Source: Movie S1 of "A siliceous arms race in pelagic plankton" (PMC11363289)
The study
The authors keep adults of the calanoid copepod Temora longicornis for two weeks on a dinoflagellate or on one of two diatoms, examine their mandible "teeth" by scanning electron microscopy, and use high-speed video to test how individual animals handle single captured cells of different prey, including diatoms with thin or thick silica shells.

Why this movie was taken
It is an example from the video experiments, in which each copepod is glued to a human hair and every captured cell is scored as consumed or rejected. Here the prey is the dinoflagellate Heterocapsa triquetra, which is not a diatom (mean equivalent spherical diameter about 15.7 µm). The previous diet of this individual is not stated. Single greyscale view with no fluorescent marker or colour code; one tethered copepod is in the frame. Playback is slowed 1:7; the recording frame rate is not given here and no clock is printed. Scale bar 0.2 mm.

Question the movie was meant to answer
How does the copepod handle a dinoflagellate cell that comes within its reach, and what becomes of that cell?

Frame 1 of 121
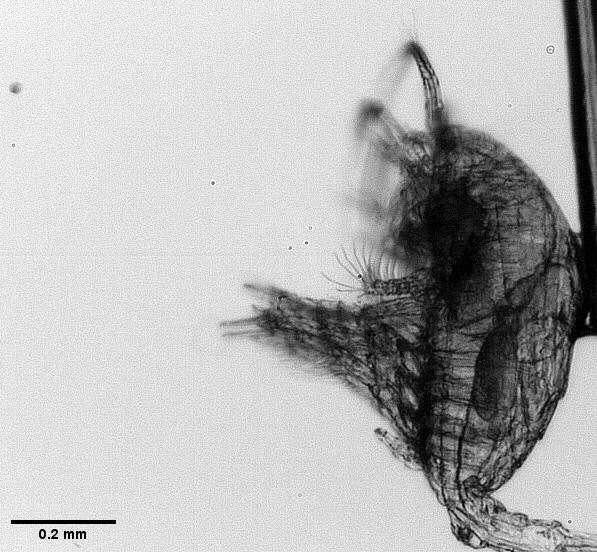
The system is a tethered *Temora longicornis*, a copepod that in other studies feeds by beating its antennae, mandibular palps and maxillules to draw a current past its ventral side. Arriving cells are sensed by touch or chemistry, the maxillae and maxillipeds draw them to the mouth, and mandibles with silica-capped teeth crush them. *Heterocapsa* has thin organic thecal plates and no silica shell, so it tests how prey is handled without silica armour: is a captured cell eaten or rejected?

The hair holds the animal by its back, leaving the head appendages and ventral side free. The copepod appears to be generating its feeding current now, because the anterior appendages are smeared by motion while the trunk is sharp. Below them a comb of long setae, probably on a maxilla or maxilliped, is spread and nearly still, and the swimming legs project ventrally in a bundle, with no sign of an escape kick. An elongated dark body in the rear of the trunk is probably gut content, suggesting earlier feeding.

One rounded particle, roughly 20 µm across and well beyond the appendages on the ventral side, is the likeliest *Heterocapsa* cell. The specks nearer the setae, one of them overlapping the comb, look too small. No capture is visible yet.

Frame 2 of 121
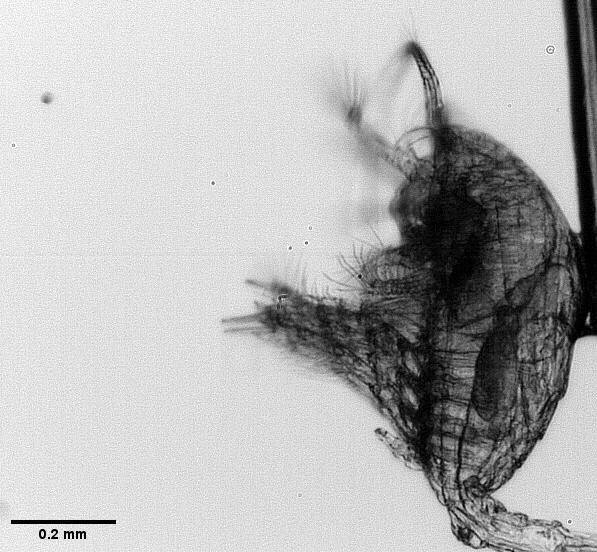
The copepod's feeding current is probably now carrying the suspected *Heterocapsa* cell in. The cell has moved about 60 µm, roughly three to four body diameters, along a line that leads to the space between the antennae and the setal comb, near the mouth. Its own swimming could contribute, and without a frame rate the speed cannot be given. It is still more than half a millimetre from the mouthparts, so nothing indicates that the copepod has sensed it yet.

The appendages are in a different phase of their beat. An anterior limb, probably an antenna, reaches outward with its setae fanned, while a more posterior mouthpart has swung down over the comb. Such out-of-phase strokes are what keep water moving in copepod feeding currents. The trunk and swimming legs hold their posture.

Correction: the small specks, including the one over the comb, have not moved despite the beating, so they are probably debris on the optics or chamber rather than suspended particles.

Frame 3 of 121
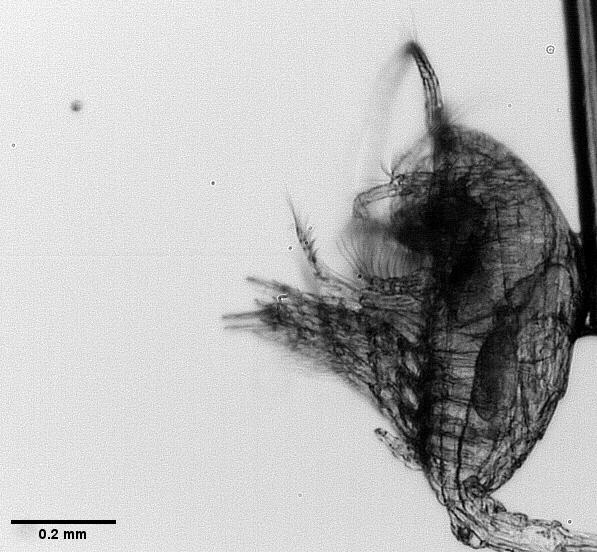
The copepod is still drawing water inward, and the suspected *Heterocapsa* cell has come another 60 µm or so toward the mouthparts, about the same step and heading as before. This steady approach supports transport by the feeding current, though without a frame rate the cell's own swimming cannot be fully excluded. The cell is still roughly 0.4 mm from the nearest setae, with no sign of interception.

The limbs have moved much further through their stroke than the cell has along its path. The probable antenna, outstretched before, is now flexed at its joint against the head, while a spiny, jointed limb just ahead of the swimming legs, probably a maxilliped, reaches outward. With the cell so distant, this is more likely part of the ongoing beat than a grasp. The swimming legs stay still, so there is no escape response.

The comb's base holds its place while the other limbs sweep. Its setae look more upright and parallel in this phase, but the setae of the flexed antenna may lie over them, so any movement of the comb itself is small or uncertain.

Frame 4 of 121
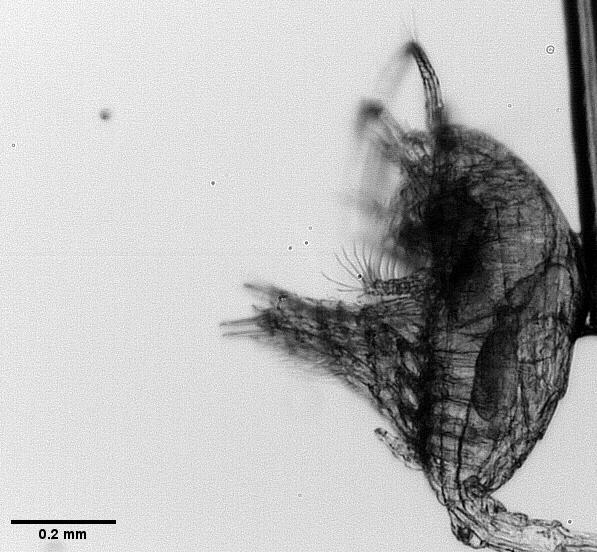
The copepod is still in its searching, current-producing phase, and the suspected *Heterocapsa* cell has been carried inward by almost the same step again, just under 60 µm on the same heading. That pace has held over three intervals while the limbs were caught in very different postures. This suggests that the overlapping strokes give a fairly steady inflow at this distance, though each interval could also span one or more whole beats.

The probable antenna has swung forward again and is blurred by its stroke. The spiny probable maxilliped has withdrawn, probably folding back toward the swimming legs. Because it reached out and returned without touching anything, its extension now looks more like part of the beat than a grasp. The comb's setae have splayed outward, opening the space in front of the mouth, but the cell is about half a millimetre from them, so this is probably cyclic too. The swimming legs have shifted only slightly, without a kick.

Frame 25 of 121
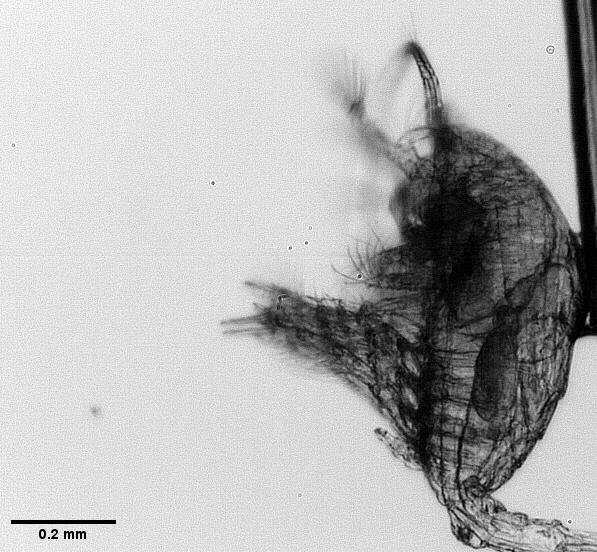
The copepod has met the first cell and is probably handling it. The current carried the cell in at 50–60 µm per frame until, within about 0.3 mm, individual strokes began to jerk it: it was pulled toward the comb in one phase and pushed slightly away whenever the antenna flexed and the maxilliped reached out. At frame 16 a body of the same contrast lies at the tips of the comb's outer setae, and at frame 17 one lies between the comb and the folded maxilliped. It is almost certainly the same cell, first touched here.

The response follows within a frame or two. At frame 18 a second spiny limb, probably the other maxilliped, stands out beside the first. At frame 19 the comb, probably a maxilla, narrows and its base shifts about 20 µm toward the mouth. The cell is not seen again. This looks like a grasp that passes the cell inward, though the dark mouthparts hide what happens next. *Temora* adults are known to react to diatom cells close to or touching the feeding appendages (PMC9006007), which fits a response at contact rather than at a distance.

Pumping restarts almost at once: the flexed posture returns after two frames instead of three, then every three again. Through frame 25 the comb is still drawn together in each open phase, so handling probably continues alongside the beat. A second particle, which entered the field far from the animal at about frame 21 and so is not an ejected first cell, drifts posteriorly in similar 60 µm steps toward the region behind the swimming legs, outside the capture zone.

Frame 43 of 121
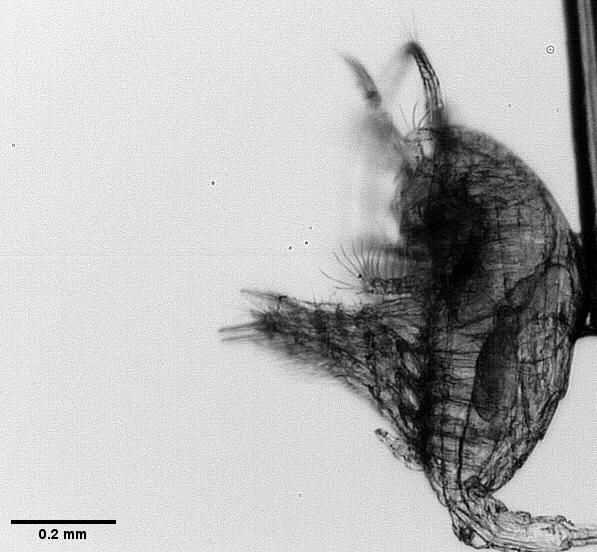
The copepod has finished any visible handling and is back to pumping, with no *Heterocapsa* cell in view. At frame 28 setae, probably including those of the opposite maxilla, still crowd over the comb, but by frame 31 the comb is spread much as it was before the cell arrived. No cell has been seen leaving the mouthparts for open water, which argues against a rejection, although one carried off behind the body could be missed. One pressed against the dark mouth region would also be hidden.

The second particle kept its heading and left the field behind the swimming legs at about frame 29, with no reaction from the limbs as it went. The copepod therefore does not respond to every cell in its current, only, as far as this shows, to one that reaches the setae.

The antennae and the probable maxilliped sweep widely, while the comb stays spread from frame 31 with only small changes in its setae. That suggests that the comb, probably a maxilla, is held ready to intercept or retain a cell while other limbs do most of the pumping. The limbs return to nearly the same posture every three frames, but their phase has drifted since frame 25, so the beat is probably not locked to the sampling. The swimming legs stay extended and the gut content is unchanged.

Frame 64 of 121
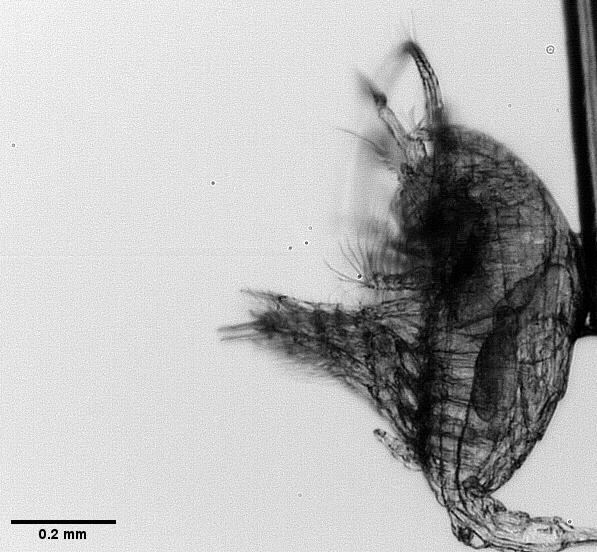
The copepod is still searching and has not switched to handling prey. No *Heterocapsa* cell reaches the setae, and the limbs return to almost the same posture every three frames. The earlier encounter shifted this rhythm and drew the comb together, and neither happens here.

One thing does interrupt the steady posture. At frames 57–58 the antennule, the long sensory limb at the front of the head, folds down against the head, and it is extended again by about frame 59. The feeding limbs keep their rhythm throughout, so this is a separate, brief movement, not a change of feeding state. A strongly blurred particle had been drifting toward the head region just before, well out of the focal plane. The antennule may have reacted to it, but spontaneous flicking or cleaning would look the same.

The limbs appear to work as opposed pairs. As the antenna flexes back toward the mouthparts, the probable maxilliped arcs forward in front of the swimming legs. The antenna then reaches forward again while the maxilliped folds away, reopening the space before the comb. Moving apart probably draws water in and closing expels it, which fits the first cell's being pushed slightly outward in the closing phase, although coarse sampling could distort the order. The comb stays spread, the swimming legs stay extended and the gut content is unchanged.

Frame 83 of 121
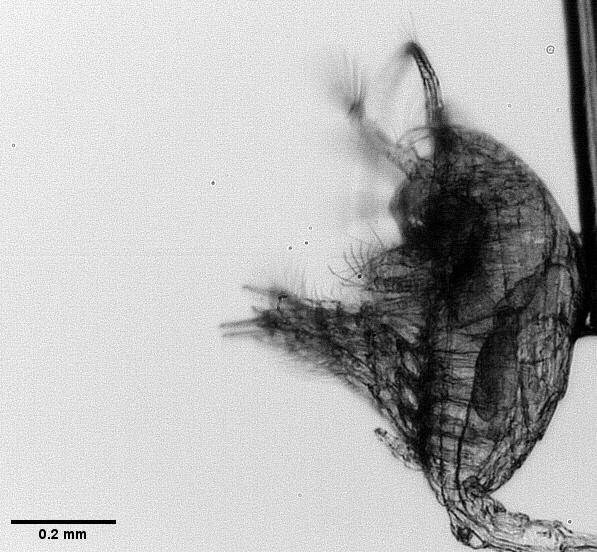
The copepod is still searching. The antenna and probable maxilliped keep alternating on the same apparent three-frame rhythm, with only a gradual drift in phase since the last note, so there is no pause for handling. No *Heterocapsa* cell reaches the setae; one faint particle crossed the water far from the appendages and left without a reaction. The antennule stays extended after its brief fold. The swimming legs, posture and gut content are unchanged.

The limbs are now in their open phase: the antenna is fanned forward, the maxilliped is probably folded along the swimming legs with its setae raised, and the space before the mouth is clear. A rounded bulge, probably the labrum, is exposed there. It carries a tiny bright patch that was already visible in open phases before the first cell arrived, so it is probably cuticle or refraction at the mouth, not prey.

A dark arch crosses above the comb, just as it did in the opening frames. It is probably an overlying limb, and the comb beneath it, probably the maxilla, still stands spread.

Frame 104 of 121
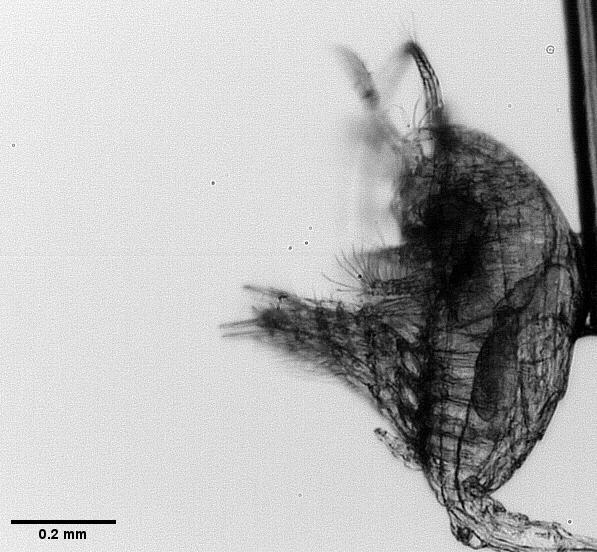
The copepod is still pumping water and searching, but its antennule has moved again. At frames 91–94 it curls down in front of the head and then straightens, a slower fold than the one near frame 57. The antenna and probable maxilliped keep alternating on the three-frame rhythm throughout, with at most a small shift in phase. A defocused particle had passed far out on the ventral side and left behind the animal a few frames earlier, but nothing ties the fold to it. Cleaning, spontaneous flicking or a response to something outside the focal plane are all possible.

No *Heterocapsa* cell reaches the setae or is visibly held, and the comb does not draw together as it did when the first cell was taken. The antennule movement therefore does not look like prey handling. The swimming legs and gut content are unchanged.

The tiny bright patch on the probable labrum has kept returning in open phases, as expected of cuticle or refraction. A dark limb now crosses above the comb, and the setae beneath it stand spread, so the probable maxilla still looks ready to intercept prey.

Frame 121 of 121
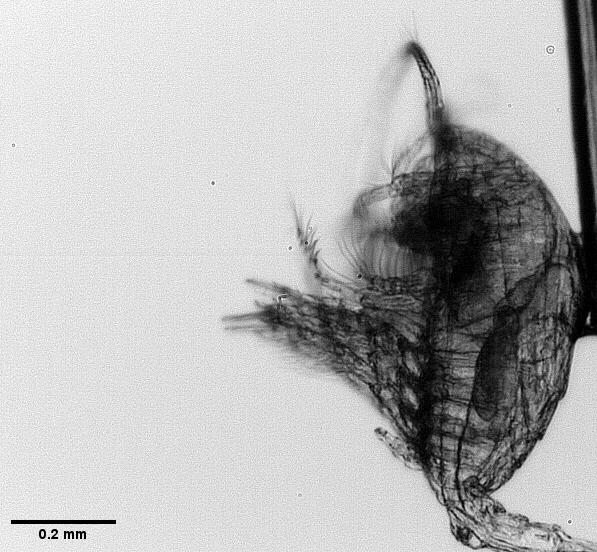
The copepod ends the movie still pumping and searching. The antenna and probable maxilliped keep their apparent three-frame rhythm with a slight phase drift, and the limbs are now in the closing phase: the antenna is flexed over the mouth region while the spiny maxilliped reaches out ahead of the swimming legs. One faint, defocused particle crossed the water on the ventral side and passed beyond the legs without any change in the beat. No *Heterocapsa* cell is approaching or visibly held.

The first cell's arrival and the copepod's response to it remain the only encounter in which a cell is seen to reach the setae. The cell met the comb's setae, the maxillipeds and comb closed in, and nothing has since been seen coming back out. That sequence fits ingestion, but the mandibles and mouth are too dark to show crushing or swallowing. The unchanged gut mass cannot decide, since one 16 µm cell would add almost nothing to it. The roughly ninety frames of regular pumping since then show that any handling was brief and that the animal returned to the state in which it meets its next prey.

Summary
The tethered *Temora* beats its head appendages to draw water toward its mouth, while a spread comb of setae, probably a maxilla, stands where it can intercept cells. A *Heterocapsa*-sized cell came in at 50–60 µm per frame. Within about 0.3 mm the separate strokes jerked it back and forth, and at frames 16–17 it lay at the comb's outer setae and then between the comb and the maxilliped. At frames 18–19 both probable maxillipeds stood out together, the comb narrowed and its base shifted about 20 µm toward the mouth. The cell was not seen again. The beat resumed at once with shifted timing, while the comb stayed drawn together in each open phase until about frame 25 and was spread again by frame 31. A second particle entered the field at about frame 21, so it was not the first cell thrown out; it passed behind the legs. Pumping then continued to frame 121. The antennule folded briefly at frames 57–58 and 91–94 without stopping it.

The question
The copepod lets its current bring the dinoflagellate to the setae, responds on contact, draws it inward with maxillipeds and maxilla, and is pumping again almost immediately, with visible handling over within about ten to fifteen frames. Approach, contact and limb response are visible. Crushing and swallowing are hidden by the dark mouthparts. No cell is seen leaving, which supports consumption, and the authors' own legend says that the cell is ingested. From the frames alone, a cell lost out of sight behind the appendages cannot be fully excluded.

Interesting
1. The response came only once the cell was at the setae, and particles that passed at a distance drew no change in the feeding beat. This fits touch or very short-range chemical sensing. Adults of this species are reported to react to diatom cells close to or touching the appendages (PMC9006007), and its nauplii only when prey touches their setae (PMC3483301). My confidence is moderate, from one encounter. Inert beads and cells offered at known distances would test it.

2. The maxilla stayed drawn in for about two beats while other limbs were already pumping. Handling and pumping may overlap, so that little feeding time is lost on an unarmoured cell; in the nauplii too, handling can be hard to tell from current production (PMC3483301). My confidence is moderate to low, because overlapping limbs could contribute. A second camera angle and stained cells would show whether prey is held there.

3. The cell moved smoothly at a distance but rocked with the strokes close in. In another copepod, such near-field oscillations have been proposed to help detect particles (PMC6882890). My confidence is good for the rocking and low for its use in sensing. If the filming was at 100 frames per second, as in a similar set-up (PMC9006007), three frames would mean a beat near 33 Hz, close to the 34–35 Hz of that copepod, but the true rate is not given. Faster filming would settle it.

